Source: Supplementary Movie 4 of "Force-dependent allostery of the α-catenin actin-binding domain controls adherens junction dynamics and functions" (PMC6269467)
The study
Α-catenin links the cadherin-catenin adhesion complex to actin filaments at cell-cell junctions. The authors alter two parts of its actin-binding domain, the α1-helix and the β-hairpin (βH), and test what these parts do in cell adhesion and tissue repair.

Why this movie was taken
It is part of the scratch wound tests. R2/7 epithelial cells, which lack their own α-catenin, stably express one αE-catenin variant, fused to GFP, but only phase contrast is shown here, so there is no colour marker. Four panels: top left, full-length (WT); top right, H1, a four-residue change designed to unfold the α1-helix; bottom left, βH deleted (WTΔβ); bottom right, both changes (H1Δβ). Monolayers were scratched with a pipette tip, left for 2 h, then filmed in mitomycin C to limit cell division. In each panel the cell sheet is at the top and the cell-free wound below. One frame every 10 min for 15 h (91 frames), 20× objective; no clock or scale bar is printed.

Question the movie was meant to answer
How do the cell sheet and the individual cells at the wound edge move over time in each of the four lines?

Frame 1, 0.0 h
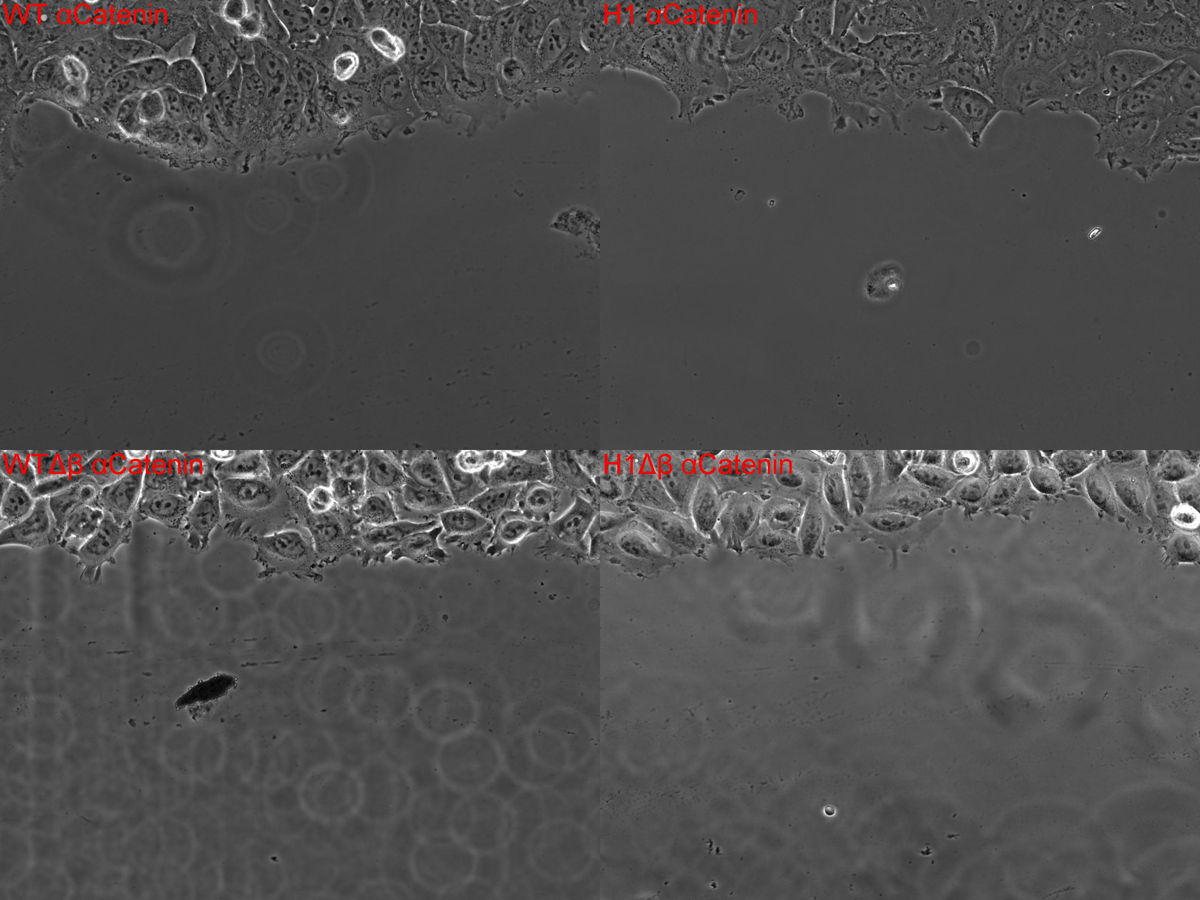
Each panel shows an epithelial sheet about to repair a scratch. Cadherins bind neighbouring cells together, and β-catenin and α-catenin couple them to actin, so pulling forces pass from cell to cell. In other work, α-catenin holds actin more firmly under tension, and unfolding of the α1-helix is thought to be part of that switch; the βH has been linked to bringing actin filaments together. Edge cells normally crawl on lamellipodia while their junctions keep followers in tow. Because mitomycin C limits division, advance here should mostly reflect migration and spreading, and so test how each variant balances cohesion against movement.

Two hours after scratching, all four wounds are open, but the sheets already differ. WT and H1 cells lie flat and closely apposed with mostly faint borders, and their margins include smooth concave stretches between protruding cells, probably tension shared across neighbours. Both βH-deleted lines contain more separately outlined cells whose phase-bright borders suggest thicker, less spread edges and looser contacts; H1Δβ cells are often elongated. WTΔβ edge cells extend short, ragged protrusions individually, as the close-up shows. Weaker junctional coupling could explain this, though local density or scratch damage could contribute. The few rounded, bright cells may be dying, detaching or mitotic. One frame cannot reveal speed or persistence.

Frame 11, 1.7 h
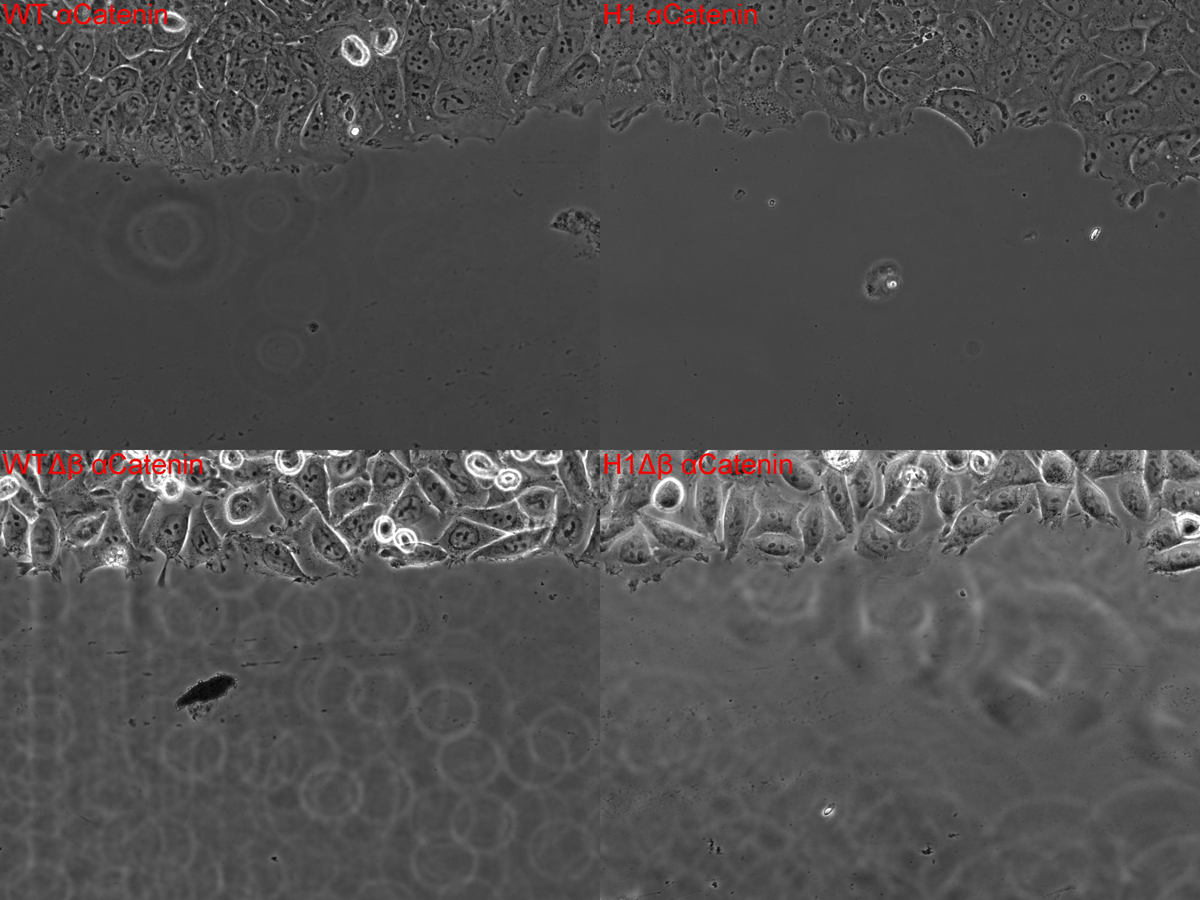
The WT and H1 sheets are starting to close their wounds as connected fronts, with the lagging stretches moving most. WT cells fill the margin's hollows while the foremost bulge advances less, so the edge straightens. Behind it, cells draw out toward the wound but stay closely apposed, probably because crawling edge cells pull on followers through their junctions. H1 cells also fill their concave stretches, and one pointed edge cell spreads into a broad, arched front, so the H1 change has not prevented coordinated advance so far.

Both βH-deleted fronts advance too, on average by about half to two-thirds as much. Their edge cells keep changing shape and extend short or spiky protrusions one by one. Weaker transmission of force between neighbours could explain the smaller gain, but differences in starting edge shape could as well.

Near the WTΔβ edge, a cell rounds up and becomes two small rounded cells, most likely a division. WT cells do this as well: one rounds up, becomes a pair by about 0.8 h and has flattened by 1.2 h. Mitomycin C blocks DNA replication, so cells already past S phase may still divide. A granular WTΔβ edge cell is probably dying.

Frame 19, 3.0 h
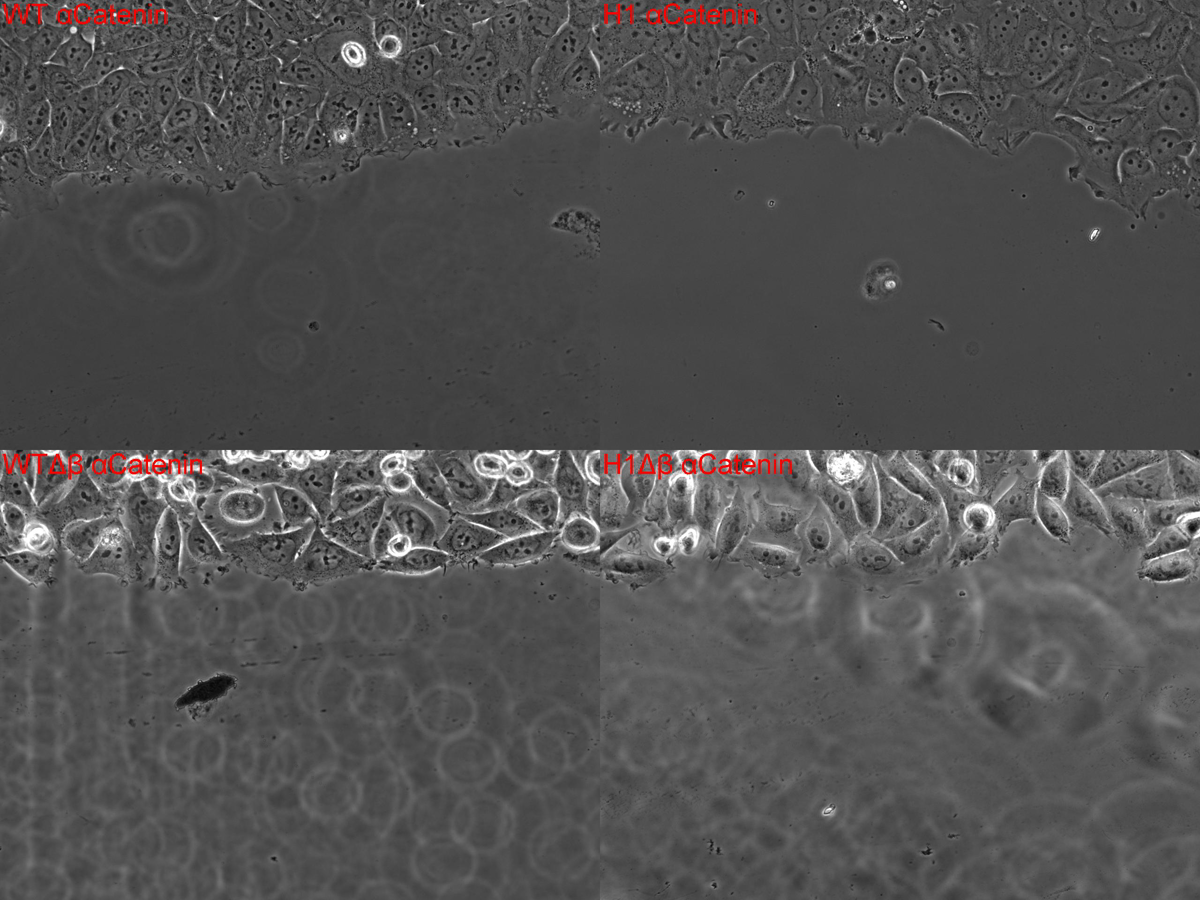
All four sheets keep advancing, and H1Δβ now gains about as much as WT and H1. WT cells fill the hollow beside the foremost bulge, leaving a smoother, gently sloping margin, while fine ruffled lamellipodia line much of the edge. H1 cells gain most around their leading lobe, where cells spread broadly yet stay attached to followers. Edge crawling resisted by intact junctions would probably produce this shared advance.

The WTΔβ front gains least, roughly half as much as WT. In both βH-deleted lines cells lengthen, widen and reshape individually, but in H1Δβ this still moves much of the margin, although the deepest recess persists. Separate reshaping therefore does not by itself prevent progress. Cells rounding up near the wound temporarily lose traction and may contribute to the slower WTΔβ front. In H1Δβ, an edge cell rounds by about 2.5 h and appears as two small round cells by 3.0 h, probably a division escaping the mitomycin block; other cells round in both lines. The granular WTΔβ cell remains attached, so its death is still unproven.

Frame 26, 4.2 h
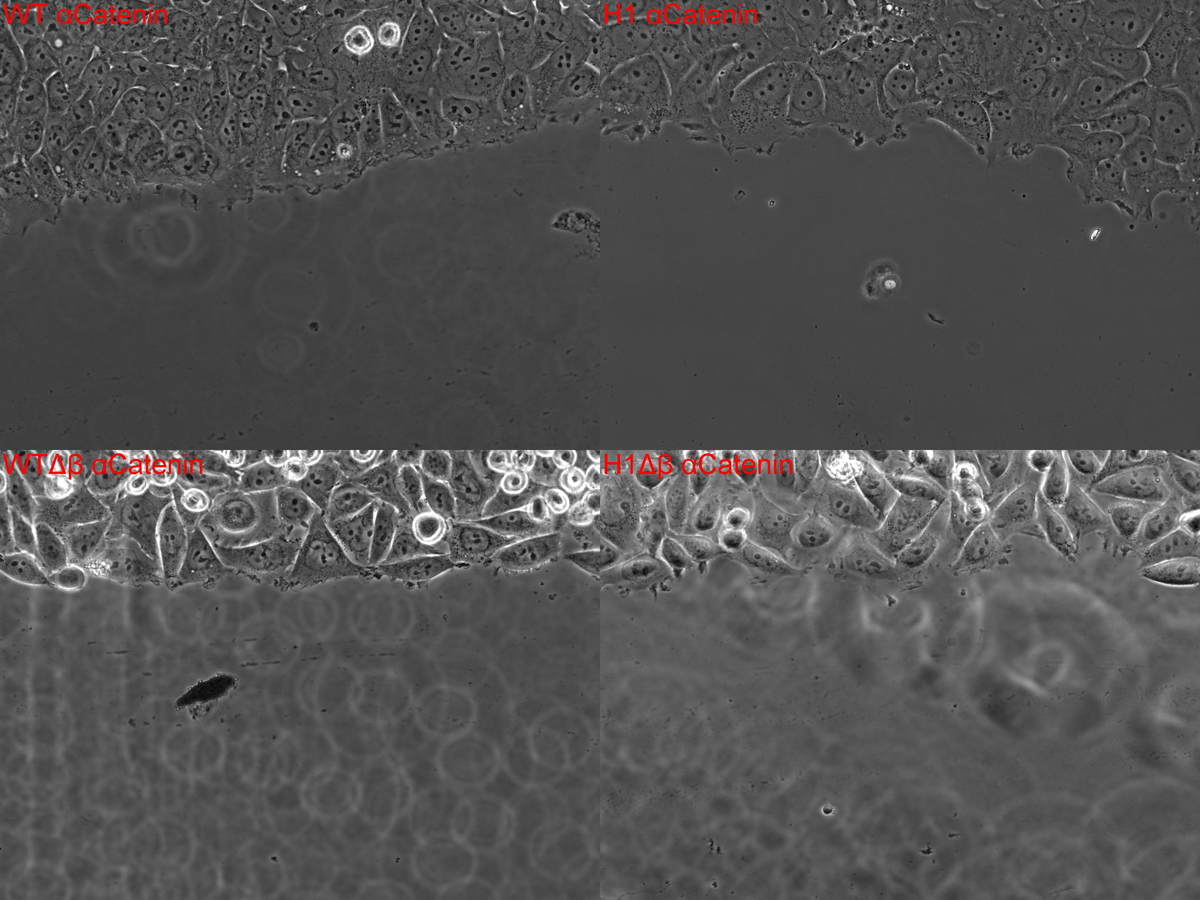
All four sheets creep into their wounds by a fraction of a cell length, WT the furthest. WT edge cells advance mostly on the already leading side, so the margin stays sloped. H1 cells push forward as broad lobes, and the arched stretch between them lags, probably because cells there share tension with their attached neighbours.

The βH-deleted fronts advance as well, H1Δβ about as much as H1 and WTΔβ somewhat less than WT, while their cells stay busy individually. In WTΔβ, a cell behind the edge rounds up fully by 3.8 h and stays round, and another rounded cell becomes lobed and then appears as smaller round cells, probably a division. In H1Δβ, the earlier daughter pair flattens and respreads, which supports division rather than death, and two further round pairs appear, one at about 3.3 h behind the front and one at about 4.0 h beside the first. This frequent rounding probably costs local traction, yet the fronts keep moving around it. The granular WTΔβ cell still remains attached.

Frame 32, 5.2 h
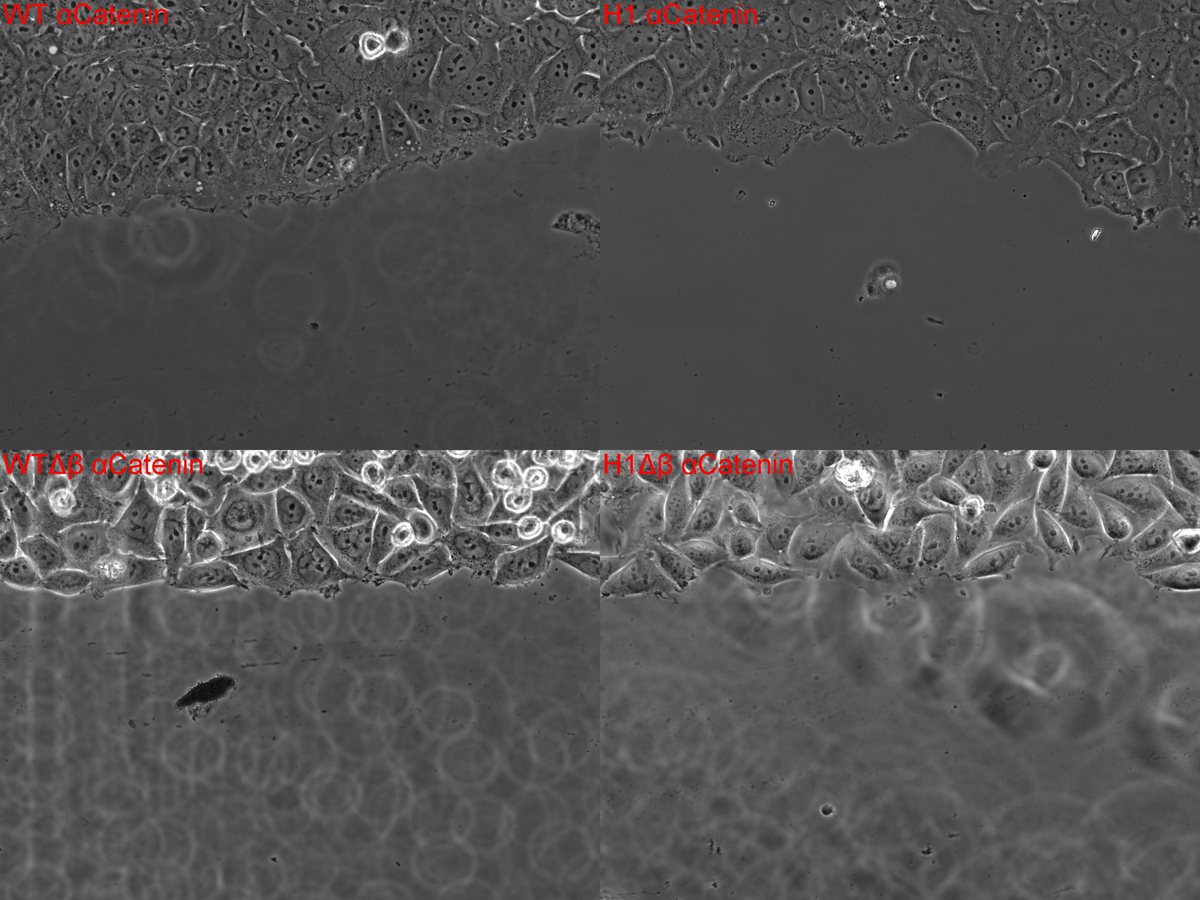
The βH-deleted lines are completing divisions while their fronts continue to creep. In WTΔβ, the cell that had rounded behind the edge cleaves into two round cells by 4.5 h, confirming that it was mitotic; the pair is still mostly round at 5.2 h. A smaller round cell nearby flattens back among its neighbours by the end. In H1Δβ, the round pair beside the first has also begun to respread by about 4.8 h, again favouring division over death. Edge cells still reshape separately, several lying along the wound margin. Even so, the H1Δβ front gains slightly more than H1 in this hour and WTΔβ about as much as H1, so individual reshaping is compatible with slow shared progress.

WT cells gain the most, spread along much of a ruffled margin and with closely apposed followers. H1 advance is concentrated beside the arched stretch, where a cell pushes out a thin lamella; the arch itself hardly moves, and its cells remain joined around it.

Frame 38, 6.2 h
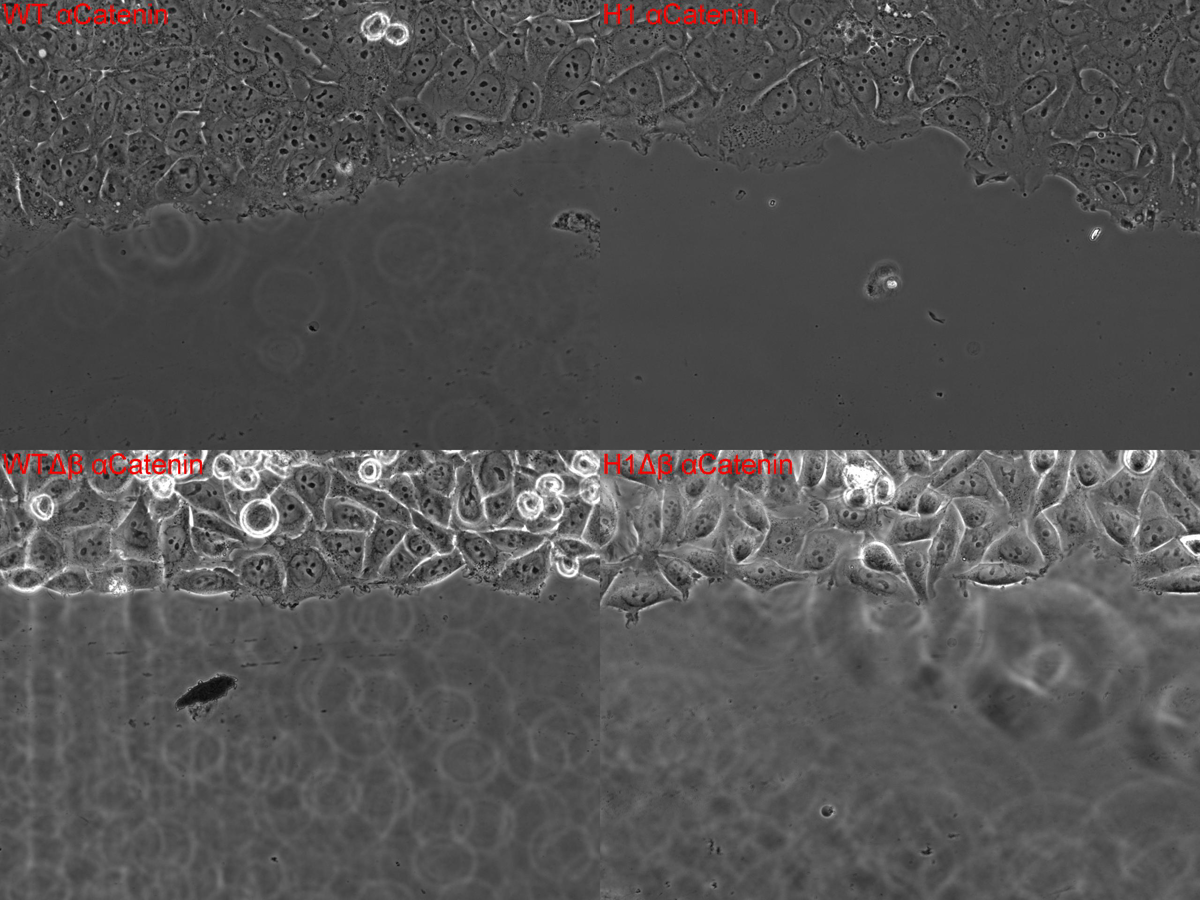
The βH-deleted cells are still cycling between rounding and spreading while their fronts edge forward. In WTΔβ, the confirmed daughter pair flattens back among its neighbours by about 6.0 h, finishing that division. A large spread cell behind the front then retracts from about 5.7 h and is a smooth sphere by 6.0 h, probably entering mitosis as cortical tension rises and adhesions are released. The granular edge cell shrinks to a small clump, which strengthens the case for death. The WTΔβ front gains only about half as much as WT in this hour.

H1Δβ gains nearly as much as WT: one edge cell bulges out, another extends a narrow tip, and neighbours follow by smaller amounts. These cells protrude individually, but they are not held back overall.

WT cells advance as a continuous front over most of the margin. In H1, a cell at one end of the arched stretch spreads a broad, ruffled protrusion while staying joined to its followers; the hollow beside it hardly fills.

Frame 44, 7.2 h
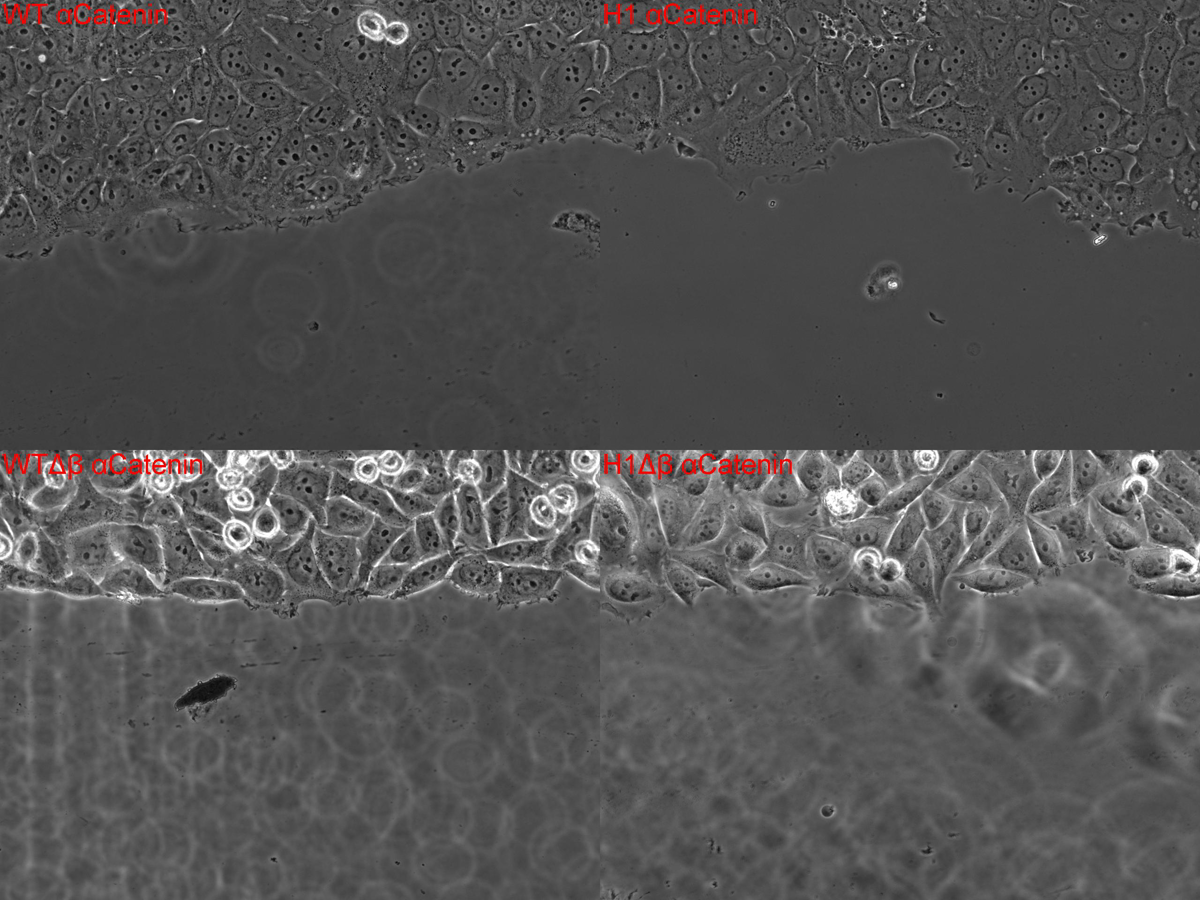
WTΔβ and H1Δβ cells are finishing more divisions while their fronts advance about half to three-quarters as much as WT. In WTΔβ, the large sphere elongates at 6.5 h and cleaves by 6.7 h into two round cells, confirming the suspected mitosis. A WTΔβ cell close to the edge behaves differently: it contracts into a small round body by 6.5 h and flattens again by 6.8 h without dividing. That is short for mitosis, so it probably lost and regained adhesion, as a weakly anchored cell might. In H1Δβ, a cell near the edge rounds up, blebs at 6.8 h and becomes a pair by about 7.0 h, probably another division. The edge cell that had bulged into the wound keeps the ground it gained, so solitary protrusion there was not simply reversed.

WT cells again advance mainly on the leading side behind ruffled lamellipodia. In H1, the broad protrusion changes shape more than it advances, and most of the new ground comes on the other side of the arched hollow, where cells push out while still joined; the hollow itself barely fills.

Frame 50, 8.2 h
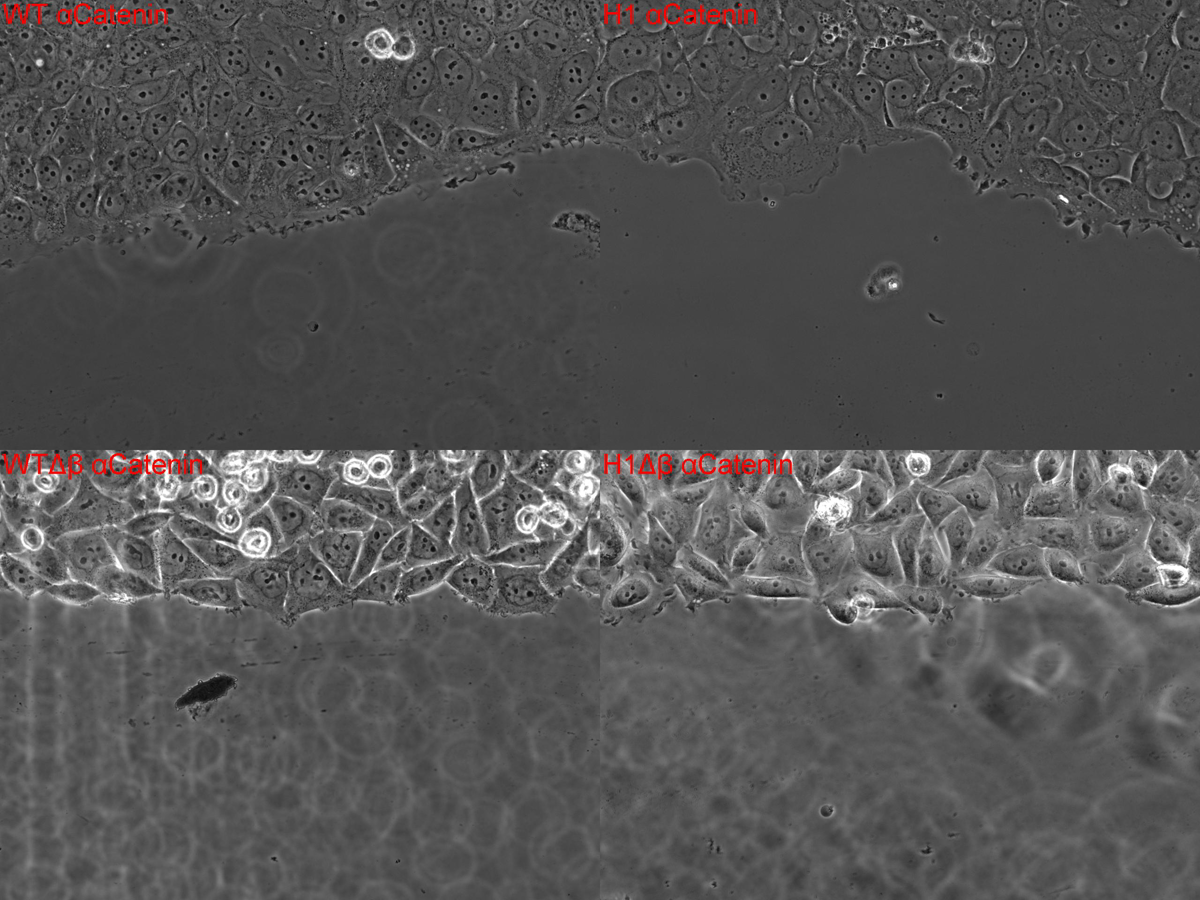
The H1Δβ front advances at about the WT pace while two of its daughter cells are displaced through the edge. The rounded pair turns and shifts to the wound margin by 7.8 h, and by 8.2 h one member looks larger and less phase-bright, so its state of attachment is uncertain. Weak junctional anchorage could let such cells be displaced, although rounding alone also loosens adhesion. Another H1Δβ edge cell pushes thin ruffles into the wound, while several neighbours lie stretched along the margin rather than pointing into it; the front nevertheless moves as a whole.

In WTΔβ, one daughter of the large cell that cleaved at 6.7 h respreads by about 7.5 h while its sister stays round, and the margin gains about half as much as WT.

H1 now gains least of the four. Its broad protrusion moves out slightly, still joined to its followers, and the adjoining hollow hardly fills. Farther back, an H1 cell collapses into a bright, blebbing body at 8.2 h, probably dying. WT cells creep forward as a continuous, ruffled front. H1 cells thus keep cohesion while their progress slows.

